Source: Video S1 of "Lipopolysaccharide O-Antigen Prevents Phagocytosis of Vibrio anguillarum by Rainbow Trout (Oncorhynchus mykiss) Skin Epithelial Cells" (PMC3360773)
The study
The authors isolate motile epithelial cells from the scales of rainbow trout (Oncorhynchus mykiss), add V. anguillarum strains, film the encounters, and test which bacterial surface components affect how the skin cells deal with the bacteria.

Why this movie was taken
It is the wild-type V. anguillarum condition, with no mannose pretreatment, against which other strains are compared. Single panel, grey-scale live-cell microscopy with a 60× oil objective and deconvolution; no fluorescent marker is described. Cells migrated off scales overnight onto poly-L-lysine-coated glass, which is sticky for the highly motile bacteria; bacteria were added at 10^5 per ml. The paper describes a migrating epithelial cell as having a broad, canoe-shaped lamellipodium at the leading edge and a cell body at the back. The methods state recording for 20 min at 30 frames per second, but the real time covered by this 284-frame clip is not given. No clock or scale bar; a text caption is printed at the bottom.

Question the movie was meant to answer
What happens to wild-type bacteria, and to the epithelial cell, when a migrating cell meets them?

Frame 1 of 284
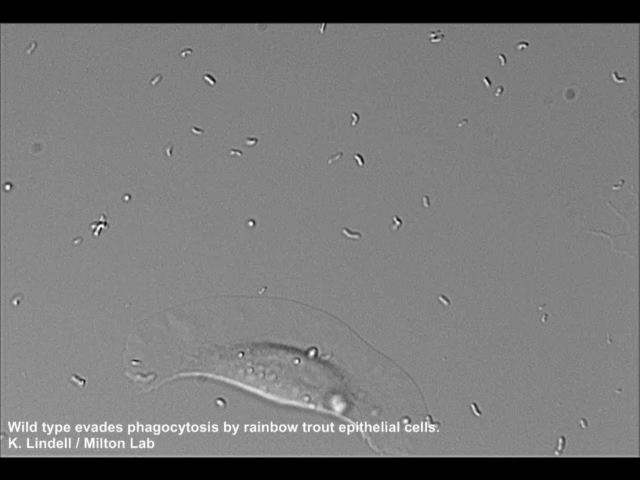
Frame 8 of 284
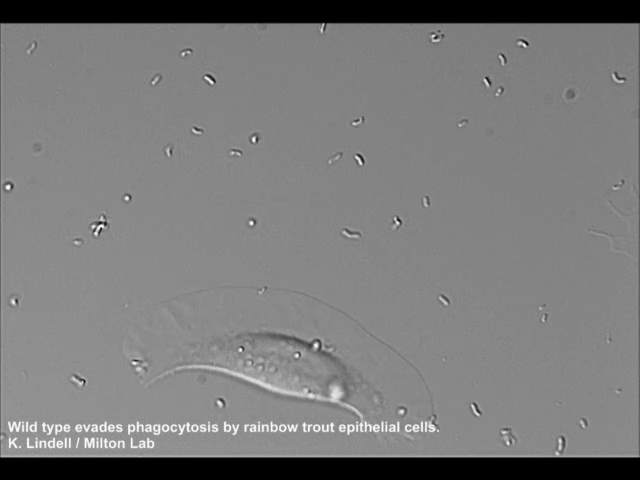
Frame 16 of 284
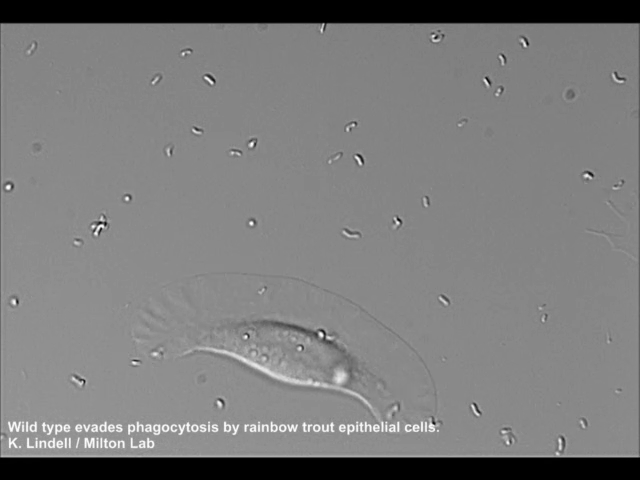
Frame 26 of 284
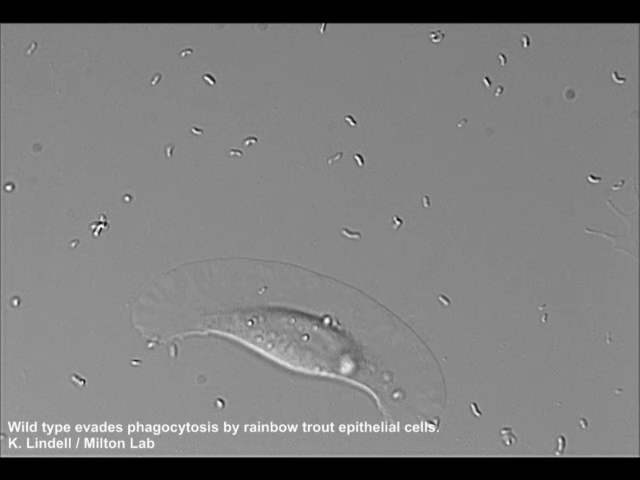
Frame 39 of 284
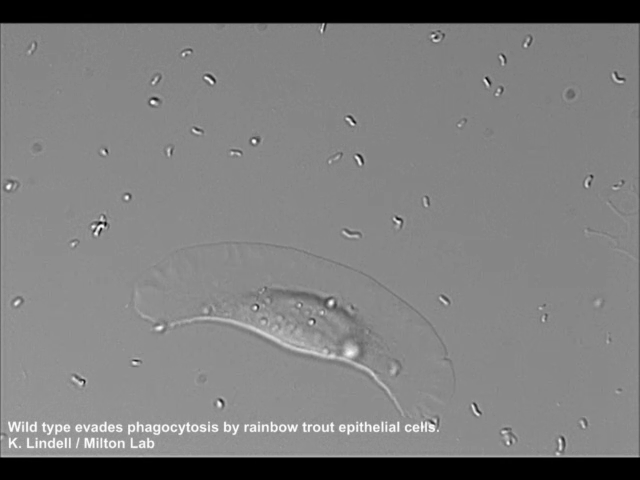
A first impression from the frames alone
The cell leaves a nearly bacteria-free track. Seen: the lawn ahead of the cell at frame 1 is largely absent from the swept area late in the film, while most bacteria outside the path remain. The earlier rough count was about 10 of 12 lost in the path against 1 of 22 outside. Inference: a single crawling epithelial cell could clear a surface without eating the bacteria, by dislodging, sweeping or carrying them off. That would be a skin defence the phagocytosis assay would miss, and it means 'evades phagocytosis' is not the same as 'unaffected by the cell'.

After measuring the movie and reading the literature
Crawling skin cell sweeps bacteria from its path
In this film of one trout skin cell, 12 of the 14 wild-type bacteria met by its thin front edge were moved or lost, against 1 of 24 it never met, and the source paper already describes this displacement.

Tests first that are missing: no non-motile or dead bacteria, no imaging of the fluid above, no label for uptake and only one wild-type cell. So 'displaced by the cell' is seen; 'swam away', the force involved and any defensive role are not tested. The automated S1 count did not reach significance with the first mask (p 0.16) and did only after I widened it (p 0.021).

The first reader saw that glass crossed by a crawling trout skin cell ends up almost free of wild-type Vibrio, and suggested clearing without eating. The loss is real and is already described by the authors. The field does not drift. Of 14 bacteria or clumps met by the leading edge, 12 were no longer in place at the end; of 24 never met, one was lost (p 4e-7, a check, descriptive). The track is not perfect: one bacterium left before contact, two were overrun and stayed, and one new one landed behind the cell.

How they go is visible. They sit still until the edge touches them, then turn, ride the moving line and vanish, or tumble out of focus just ahead of it. One was carried along the edge for more than 100 frames and left beside the track; another freed one resettled ahead of the cell. A faint body moving over the lamellipodium to the cell body may be carriage or uptake, but could explain only one or two losses.

In 5 of 5 other movies the bacteria first present are lost more in the swept area than far away. Only two of these test clearing without eating. The complemented strain does so clearly (6 of 19 kept against 39 of 39, and contact pushing is seen). The mannose movie is weak: 4 of 8 kept against 64 of 75, and its total count fell only from 8 to 6. In one mutant movie (S4) the total also fell little, 13 to 10. The three mutant movies cannot separate eating from sweeping.

The paper says that the cells displaced bacteria from the surface so that they swam away, or to the side, and passed over one without disturbing it; Figure 1 marks displaced bacteria in this movie. What remains is a count for one cell, with support from one complemented-strain movie, and an untested idea that sweeping protects skin. On glass, freed bacteria can resettle.

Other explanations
1) Uptake or carriage on the cell: a blurred body moves over the lamellipodium to the cell-body margin in frames 93-105, and a second granule appears beside an existing one by about frame 116. Fits the paper's 'few percent'; could account for one or two losses; main cause 0.05. No test of what is inside the cell is possible in this label-free film. 2) Spontaneous detachment: real (1 of 24 never met, and 1 in the path before contact), too rare; main cause 0.02. 3) Hidden under the cell or out of focus: mostly excluded, since the track is clear after the cell passes and two bacteria stay visible under it. 4) Active release by the bacteria on touch: not excluded, about 0.2 as a contributor; needs a non-motile or dead strain.

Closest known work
PMC3360773 (the source; opened in passages) is the only paper I opened: same movie, same fates. What is left is the inside/outside count. Seen as search abstracts only, not opened: PMC5691206, cell aggregates clear microparticles from a substrate by taking them up; PMC12462119, immune genes in salmon keratocytes exposed to bacteria.

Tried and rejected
Patch correlation alone calls bacteria that rotate in place lost, so it was combined with viewing. The first swept mask gave no significant loss in S1 (p 0.16) or S7 (p 0.061); the 20 px widening was chosen after seeing this, so the a check values are not independent confirmation. In S7, 3 of the 4 listed losses show no clear moment of contact in the frames displayed, so displacement by the edge is not shown for them; likewise the first strip in S6. Deposition by the cell was considered for the bacterium appearing at frame 87; it appears upright and pivoting on open glass, so a new landing is more likely. My first version said swept bacteria are cleared with similar efficiency whether or not they are eaten; the counts do not support that and it is withdrawn.

